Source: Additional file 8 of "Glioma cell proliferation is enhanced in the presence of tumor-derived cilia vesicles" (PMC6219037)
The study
The authors use piggyBac transgenesis to make patient-derived human glioblastoma cells (line L0) that stably express Arl13b:GFP, film their primary cilia in living, proliferating cultures, and test how cilia relate to tumour cell growth.

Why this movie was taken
It is one of a set of time-lapse recordings describing cilia in the Arl13b:GFP clones, here clone D4, with no drug treatment stated. Green is Arl13b:GFP, a membrane-bound GTPase tagged to mark the primary cilium; red is taken to be DRAQ5, which labels nuclei. Single merged panel, adherent cells in a glass-bottom dish at 37 °C and 5% CO2, inverted epifluorescence microscope, 40× air objective. Images were taken every 5 min; the caption gives 22.25 h in total, but this file has only 36 frames (about 3 h at that interval), so it may be an excerpt, and its start within the recording is unknown. No clock is printed. Scale bar 5 µm.

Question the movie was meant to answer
How do the shape, length and position of the GFP-labelled cilium change over time, if at all?

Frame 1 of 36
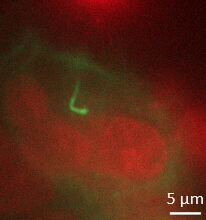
A glioblastoma cell here carries a single primary cilium, a microtubule-based projection that grows from the mother centriole and is sheathed in a specialised membrane. Arl13b, a lipid-anchored GTPase, is concentrated in that membrane, so Arl13b:GFP outlines the cilium. In other cells, intraflagellar transport balances assembly against loss at the tip, the cilium concentrates receptors and Hedgehog components, and it is usually dismantled before division, when the centrioles are needed at the spindle poles. This makes its stability of interest in proliferating tumour cells, and the movie asks whether its length, shape and position hold steady or change.

At the start the cilium is well formed, about 6–7 µm long in projection, and sharply bent. Its shorter, brighter arm ends in a slight swelling beside the nuclear region, while the longer arm fades away from it. The swelling may be the base near the centrosome or an Arl13b-rich tip; without a centriole marker I can't assign polarity, and the fading may simply be the cilium leaving focus. Weaker GFP along the cell margin probably reflects tagged protein in the plasma membrane. The nearby DRAQ5-stained nucleus is smooth-edged, without condensed chromosomes, consistent with interphase, though overlapping nuclei make it uncertain which one belongs to the ciliated cell.

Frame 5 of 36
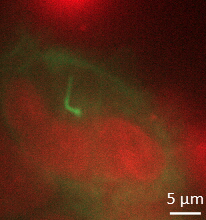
The cilium stays at a steady length while its cell slowly reshapes around it. Over about 20 minutes it measures close to 7 µm throughout, with no sign of net growth, resorption or shedding, as expected if assembly and loss at the axoneme tip are balanced. The sharp bend also persists, so it is a lasting configuration and not a momentary flick; the arms open only slightly as the shorter one tilts toward the nucleus. Something probably holds the bend, such as a membrane pocket or contact with the cell surface, though a projection can't show this.

The cilium shifts by about a micrometre, and a membrane thickening along the nearby margin travels further the same way. The adjacent nucleus becomes more tapered and oblique, and neighbouring nuclei shift too, so the cilium is probably carried by cell movement and cortical remodelling. Its Arl13b:GFP signal is somewhat dimmer, but focus or bleaching could explain that. The nucleus still looks interphase.

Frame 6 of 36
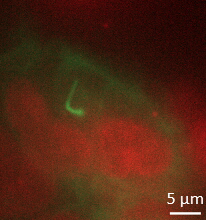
The cilium flexes at its bend while keeping its length. Within one interval the angle between its arms closes from roughly 110° to near 90°, reversing the slight opening seen earlier, yet the projected length stays close to 7 µm. The bend is therefore a persistent but compliant hinge rather than a rigid fixed angle, and the axoneme shows no net assembly or loss.

The faint end of the long arm swings about 1 µm, while the bend and the brighter end move less than half that. This weakly favours the bright end as the anchored base and the faint end as the tip, though tilt in depth could look similar.

The leading edge of the large nucleus and the margin's GFP thickening advance 1 µm or more in the same direction as the faint end. The long arm is thus probably dragged by the reshaping cell or nearby fluid, since most primary cilia lack the machinery for a motile beat. The nucleus remains interphase-like.

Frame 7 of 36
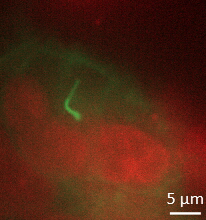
The cilium's hinge reopens at constant length, and this time the bright end does most of the moving. The angle between its arms returns from about 90° to roughly 110°, while the projected length stays near 7 µm, so the flexing is reversible within 5 minutes and needs no net axoneme growth or loss.

The short arm's bright end swings about 1 µm toward the nuclei, whereas the bend and the faint end shift less than half that. This weakens the earlier argument that the bright end is anchored because it moves least. The large nucleus, however, also shifts about 1 µm away from the nearby margin, in broadly the same direction as the bright end. If that nucleus belongs to this cell, a base coupled to it through the centrosome could be carried along; a free, passively bending tip fits as well. Polarity therefore remains open. The nucleus still looks interphase, with no sign of ciliary disassembly.

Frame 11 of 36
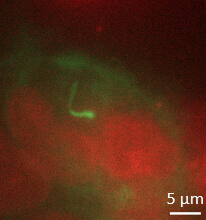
The cilium reorients progressively at its bend: over about 20 minutes its bright arm sweeps roughly 40° and carries the swollen end about 2.4 µm sideways, toward the large nucleus. The bend itself moves just over 1 µm and the faint end hardly at all, closing the angle from about 110° to 90°. Unlike the earlier back-and-forth flexing, this swing keeps one direction, though its pace is uneven.

Projected length rises gradually from about 7 to 8 µm, mostly by the bright arm. Tip assembly could contribute, but an axoneme tilting into the focal plane is an equally good explanation, so the earlier constancy now holds only to within about 1 µm.

The large nucleus rounds and moves toward the cell margin, while GFP-rich membrane briefly thickens around its far side and gathers near the faint end. Cytoskeletal remodelling is therefore probably repositioning the cilium. The still faint end weakens the idea that it is the free tip, but membrane contact could also restrain a tip. The nucleus remains interphase-like.

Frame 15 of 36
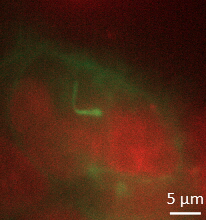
The cilium is now fluctuating around its bent shape more than reorienting, as expected of a compliant axoneme in a restless cell. The bright arm dips a further 10–15° toward the nuclei over the first 15 minutes, then swings back in the last interval, so the earlier one-way sweep does not continue. The bend stays near 90–100°. Projected length ends close to 8 µm, as it began, showing no continued growth or disassembly.

The swollen end briefly hooks toward the large nucleus, then straightens. Such local bending slightly favours a flexible, Arl13b-rich tip, but a base tilting in depth could look similar. The bend and bright end finish about 1 µm closer to that nucleus, while the faint end hardly moves.

A second Arl13b-rich structure also shows itself at the cell margin. A compact GFP spot about 1.5 µm wide appears there by 60–65 min, at the head of a line running inward several micrometres, and both blur again by 70 min. This could be a membrane fold or cell border, or the tip of another cilium passing through focus. The first cilium's faint arm dims at the same moment, so a focus change contributes. The nuclei remain interphase-like.

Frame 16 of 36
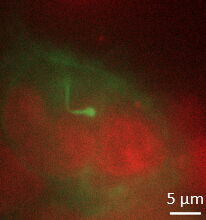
The cilium keeps its bent form, but its bright end becomes bulbous. Over this 5 min the swelling widens to about 1.5 µm and brightens, while the shaft leading to it thins and the hinge stays near 90°. Arl13b-rich membrane may be collecting there, for instance as ciliary cargo builds up at a tip. In other cells such bulges can precede shedding of ciliary vesicles, but nothing detaches here. An end turning toward or away from the objective would also look rounder and brighter, and the GFP-marked membrane around the large nucleus blurs, so focus has probably changed too.

The bright arm holds its length. The faint arm can be followed up to 1 µm further, but its end blurs into the GFP haze near the margin, so growth isn't established. Cilium and nuclei shift together by 1–2 µm, as does a speck outside the cell; cell migration or stage drift could explain this, so it says little about the cilium's anchorage. The nuclei still look interphase-like.

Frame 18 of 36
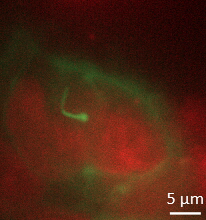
The cilium turns within its cell while keeping its shape, and it shows no sign of shedding its swollen end. The bright end hooks upward, away from the nuclei, after the first 5 min, then straightens and dips. By the end both arms have rotated about 10° the same way, leaving the hinge near 90°, so the compliant bend is still being held.

The bulb shrinks slightly to about 1.3 µm and grades more evenly into the shaft, with no detached vesicle visible. This weakens the idea of progressive cargo build-up; frame 16's bulge was probably partly focus or tilt. The faint arm's apparent extension is also lost within one interval: it measures just under 4 µm, returning the total to about 8 µm. That probably reflects haze or tilt rather than rapid axoneme loss.

GFP-marked membrane now forms a more continuous band along the margin and around the large nucleus. Cortical reshaping may contribute, but nuclear edges sharpen too, pointing to focus. The nuclei remain interphase-like, and ciliary polarity stays unresolved.

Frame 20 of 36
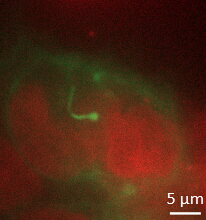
The cilium moves together with the large nucleus while keeping its length, so it is probably being carried by the reshaping cell. In the first 5 min both move only slightly, by about 0.4–0.6 µm, and the hinge rounds. In the next interval the nucleus advances about 1.4 µm and the bright end travels a similar distance the same way, with the hinge following by about 1 µm, and the arm straightens. The bright end keeps pace with the nucleus here, which fits either a base coupled through the centrosome or a whole cilium carried by the cell, so polarity stays open. Projected length stays at 8–9 µm, and the hinge ends near 90–100°.

The bulb rounds up again to about 1.5 µm on a thinner shaft, with nothing released. Its swelling is therefore reversible, from shifting Arl13b-rich membrane or from tilt and focus.

The compact GFP spot stands out on the margin again, as it did at 65 min. In the last interval it moves about 2 µm along the membrane against the nucleus's direction, so it is not simply carried with the cell body. It may be a fold, a vesicle or the tip of a second cilium. The nuclei remain interphase-like.

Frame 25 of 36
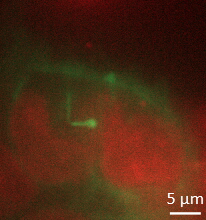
The second GFP-marked structure now looks like a bright-tipped cilium. From about 105 min a faint process runs inward from the compact marginal spot toward the nuclei, roughly 4 µm long with the spot included. The spot swings about 2 µm along the margin, mostly in one interval, while the process's inner end stays within about 1 µm. This is how a free tip would move on a shaft rooted at its inner end, though a membrane process remains possible.

The first cilium keeps its length, but its rounded hinge becomes a sharp corner. Within the first 5–10 min the shaft dims at the bend, so the bright arm seems to start just beside the faint one. The arms total 8–9 µm throughout and stay near 90–100°, so I see no net disassembly. The axoneme probably kinks here or passes between depths, perhaps at the mouth of a membrane pocket. A constriction is also possible, because in this projection the arms no longer look clearly continuous.

Its bulb hooks toward the nuclei, tips back and levels out, remaining about 1.5 µm wide with nothing released. Cilium and nuclei shift about 1–1.5 µm the same way, consistent with cell movement or drift. The large nucleus looks broader but still interphase-like.

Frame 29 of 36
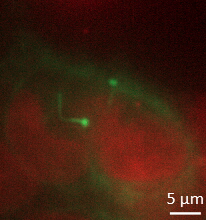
The second process swings its bright end back and forth like a flexible cilium tip. The spot sweeps about 2.5 µm one way along the margin in the first 10 min, then about 3 µm back over the next 10, while the inner end of the process stays within about 1.5 µm. The process is now plain, about 4 µm long with its spot. That makes a simple fold unlikely and favours a cilium rooted at its inner end. The spot also becomes smaller and brighter, narrowing from about 1.5 to 1.0 µm without a clear rise in total signal. The tip membrane may be rounding up and pinching at its neck, but better focus would look the same.

The first cilium flexes as a single, continuous structure, which weakens the previous note's suggestion of a constriction. Its faint arm leans away from the bright one and the hinge opens by about 25° over 15 minutes, then largely recovers. Dim shaft bridges the corner again, and projected length stays at 8–9 µm, so I see no net assembly or disassembly.

Its bulb hooks toward the large nucleus, then becomes compact and brighter at about 1.4 µm on a tapering shaft; nothing is shed. The hinge shifts about 1.5 µm away from that nucleus. The nuclei still look interphase-like.

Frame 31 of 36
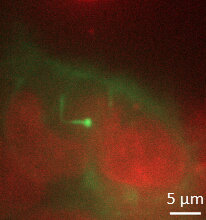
The second cilium sheds its bright tip as a vesicle. Within one 5-min interval, between 140 and 145 min, the compact spot vanishes from the end of its process and a spot of the same width, about 1.1 µm, with about 90% of its total GFP, appears about 8 µm away outside the cell. By the next interval that spot has gone too, probably carried off or out of focus. The shaft, about 3 µm long, stays behind. The spot had been the swinging end of this process for more than half an hour, so tip excision is much likelier than a passing particle, although the cut itself fell between exposures. In other work L0 cells expressing Arl13b:GFP excise their distal tips (PMC10571910), and in fibroblasts raised ciliary PIP2 makes tips swell and release vesicles, leaving a shorter cilium (PMC8789910). What triggered release here is unknown.

The bent cilium loses nothing: its bulb is still about 1.5 µm wide on a thin shaft and its length 8–9 µm, so it was not the source. By analogy its own bulb is probably the tip, but that is a guess. The large nucleus moves about 1 µm away from the margin and still looks interphase-like, so the shedding was not accompanied by visible entry into mitosis.

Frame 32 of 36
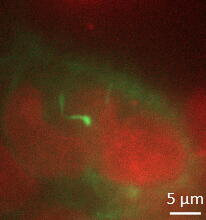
The cilium bends near its swollen end, showing that this end is flexible as well as bulbous. Within 5 min the round bulb becomes an elongated hook, turned about 45–50° from the shaft toward the nuclei, while the arm's length along its curve stays near 4.5–5 µm. This suggests that some of the earlier compact, brighter bulbs were the same short segment seen nearly end-on, although Arl13b-rich membrane may also shift within it. Repeated hooking fits a free tip slightly better than a centriole-anchored base, but polarity is still unproven.

The hinge moves about 0.8 µm toward the margin, much as neighbouring structures do, so most of that is shared cell movement or drift. The faint end hardly moves, so the faint arm shortens in projection from about 4.1 to 3.4 µm while becoming brighter. Foreshortening as it tilts fits that pairing better than loss of axoneme. Total length is now near 8 µm, without clear disassembly or shedding.

The second cilium keeps its shaft, roughly 3–4 µm long, after losing its tip vesicle: there is no rapid resorption in the first 10 min or so. It tilts only slightly, too little to show again which end is anchored. The nuclei stay interphase-like.

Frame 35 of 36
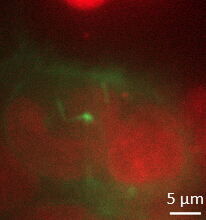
The cilium pivots as a unit and its hook straightens, again without clear net loss of length. The swollen end stays hooked for the first 5 min, then becomes compact and settles as an oval bulb about 1.5 µm across, in line with a dimmer shaft. Both arms end rotated about 15° the same way, leaving the hinge near 100–110° and the total near 8 µm. Reversible hooking and shaft dimming fit a flexible segment tilting through focus; no shedding is visible.

The second cilium, now without its bright tip, still swings from its inner end. It leans the opposite way in the last interval as its marginal end moves about 2 µm while its inner end hardly moves. This matches the swinging seen before the tip was released, so the marginal end is probably the free end and the inner end the base. The remaining shaft is still roughly 3–4 µm long, with no visible regrowth of a bulb. GFP-marked membrane gathers beside it and fades around the large nucleus, so cortical movement may help push it.

An intensely DRAQ5-stained, smooth body comes back into view beyond the margin, where a blurred one lay in the first 20 min. It is probably a rounded or detached cell with compact DNA, either dying or mitotic. The nuclei beside the cilium still look interphase-like.

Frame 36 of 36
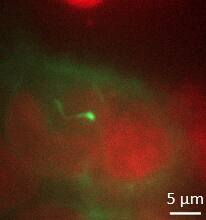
The cilium ends the recording intact: its bright end hooks again toward the large nucleus while the hinge stays open at 100° or more and total length stays near 8 µm. The bulb becomes brighter and more elongated, about 1.7 µm long, with nothing released; a flexible segment turning into focus explains this as well as gathering Arl13b-rich membrane.

The large nucleus shifts about 1.6 µm toward the cilium and its far edge draws in, yet the hinge moves only about 0.3–0.5 µm, so the two aren't rigidly coupled. The second cilium fades and leans further, its marginal end moving about 1.5 µm and its inner end less than 1 µm, as expected of a shaft rooted at the inner end. It still measures about 3.5 µm half an hour after losing its tip, with no sign of complete resorption or a new bulb.

Over these roughly 3 hours the main cilium flexes and shifts position without sustained growth or disassembly, while the neighbouring cilium releases a vesicle about 1 µm wide from its tip, beside nuclei that still look interphase-like. The main cilium's polarity stays unresolved without a centriole marker, though its resemblance to the bright-tipped neighbour suggests that the bulb is its tip.

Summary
A primary cilium is a microtubule axoneme in an Arl13b-rich membrane; in other cells, intraflagellar transport sets its length and it is usually resorbed around division. Assuming 5-min frames (0–175 min), two cilium-like structures are visible. The bent one persists throughout. It starts about 7 µm long, reaches 8–9 µm by 50 min, mainly in its bright arm, and ends near 8 µm. Its persistent hinge ranges over roughly 90–125°. The bright arm sweeps toward the large nucleus by 50 min, then fluctuates; its bulb repeatedly hooks and rounds from about 75 min, and the shaft dims strongly from about 100 min. It flexes and partly moves with its cell, suggesting compliance and not active beating. A second, fainter cilium at the cell margin carries a bright tip, first seen as a spot by 60–65 min and clearly joined to a process from about 105 min. The tip swings, compacts, and is released as a vesicle about 1 µm wide between 140 and 145 min, leaving the shaft behind. The adjacent nuclei stay interphase-like, but which belongs to which cilium, and which end of the bent cilium is its base, remain unresolved.

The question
The movie answers this largely for shape and position. The bent cilium's hinge flexes (frames 5–7, 25–29), its swollen end rounds or hooks (frames 16, 31, 32, 36), and its arms reorient by micrometres (frames 1, 11, 36), though cell movement and drift contribute. The second cilium changes form most abruptly, losing its bright tip (frames 29–30). Length is less certain. The bent cilium gains 1–2 µm in projection by frames 11–12 and loses about 1 µm by frames 32–36; modest growth or tilt could explain the gain, and tilt the loss, since the faint arm brightens as it shortens. A single focal plane cannot give true length, and about 3 h of an apparently longer recording, with no division by these cells, cannot show behaviour across the cell cycle.

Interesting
1. The second cilium sheds its tip (frames 29–30). The marginal spot and the spot 8 µm outside the cell have the same width, about 1.1 µm, and the second carries about 90% of the first's GFP. Confidence is fairly high, though the cut was not imaged. Another recording of this clone shows a bulb leaving a faint ciliary shaft, and other work describes distal-tip excision in this line (PMC10571910). The spot narrows just before release, which may be membrane pinching or better focus. Test with second-scale z-stacks, actin and axoneme markers, and vesicle collection.

2. Arl13b:GFP becomes concentrated in the bent cilium's bulb relative to its shaft: the peak ratio rises from about 1.3 (frames 1–6) to 1.4 (frames 15–20) and nearly 4 (frames 31–36). It may be loading its own tip before release, but no shedding occurs here. The pattern is sure; its cause is not, since tilt and focus contribute. Test with bleaching recovery, an IFT marker and a second membrane label in z-stacks.

3. The bent cilium's arms change at different times: the bright arm grows from about 2.9 to 4.4 µm by 55 min while the faint arm stays at 4–5 µm, and the faint arm shortens to about 3.4 µm only from 155 min. This argues against a bend simply sliding along a fixed axoneme, and for early tip growth or tilt followed by a separate late tilt. Confidence is low to moderate. Test with 3D imaging plus centriole, axoneme and pocket markers.

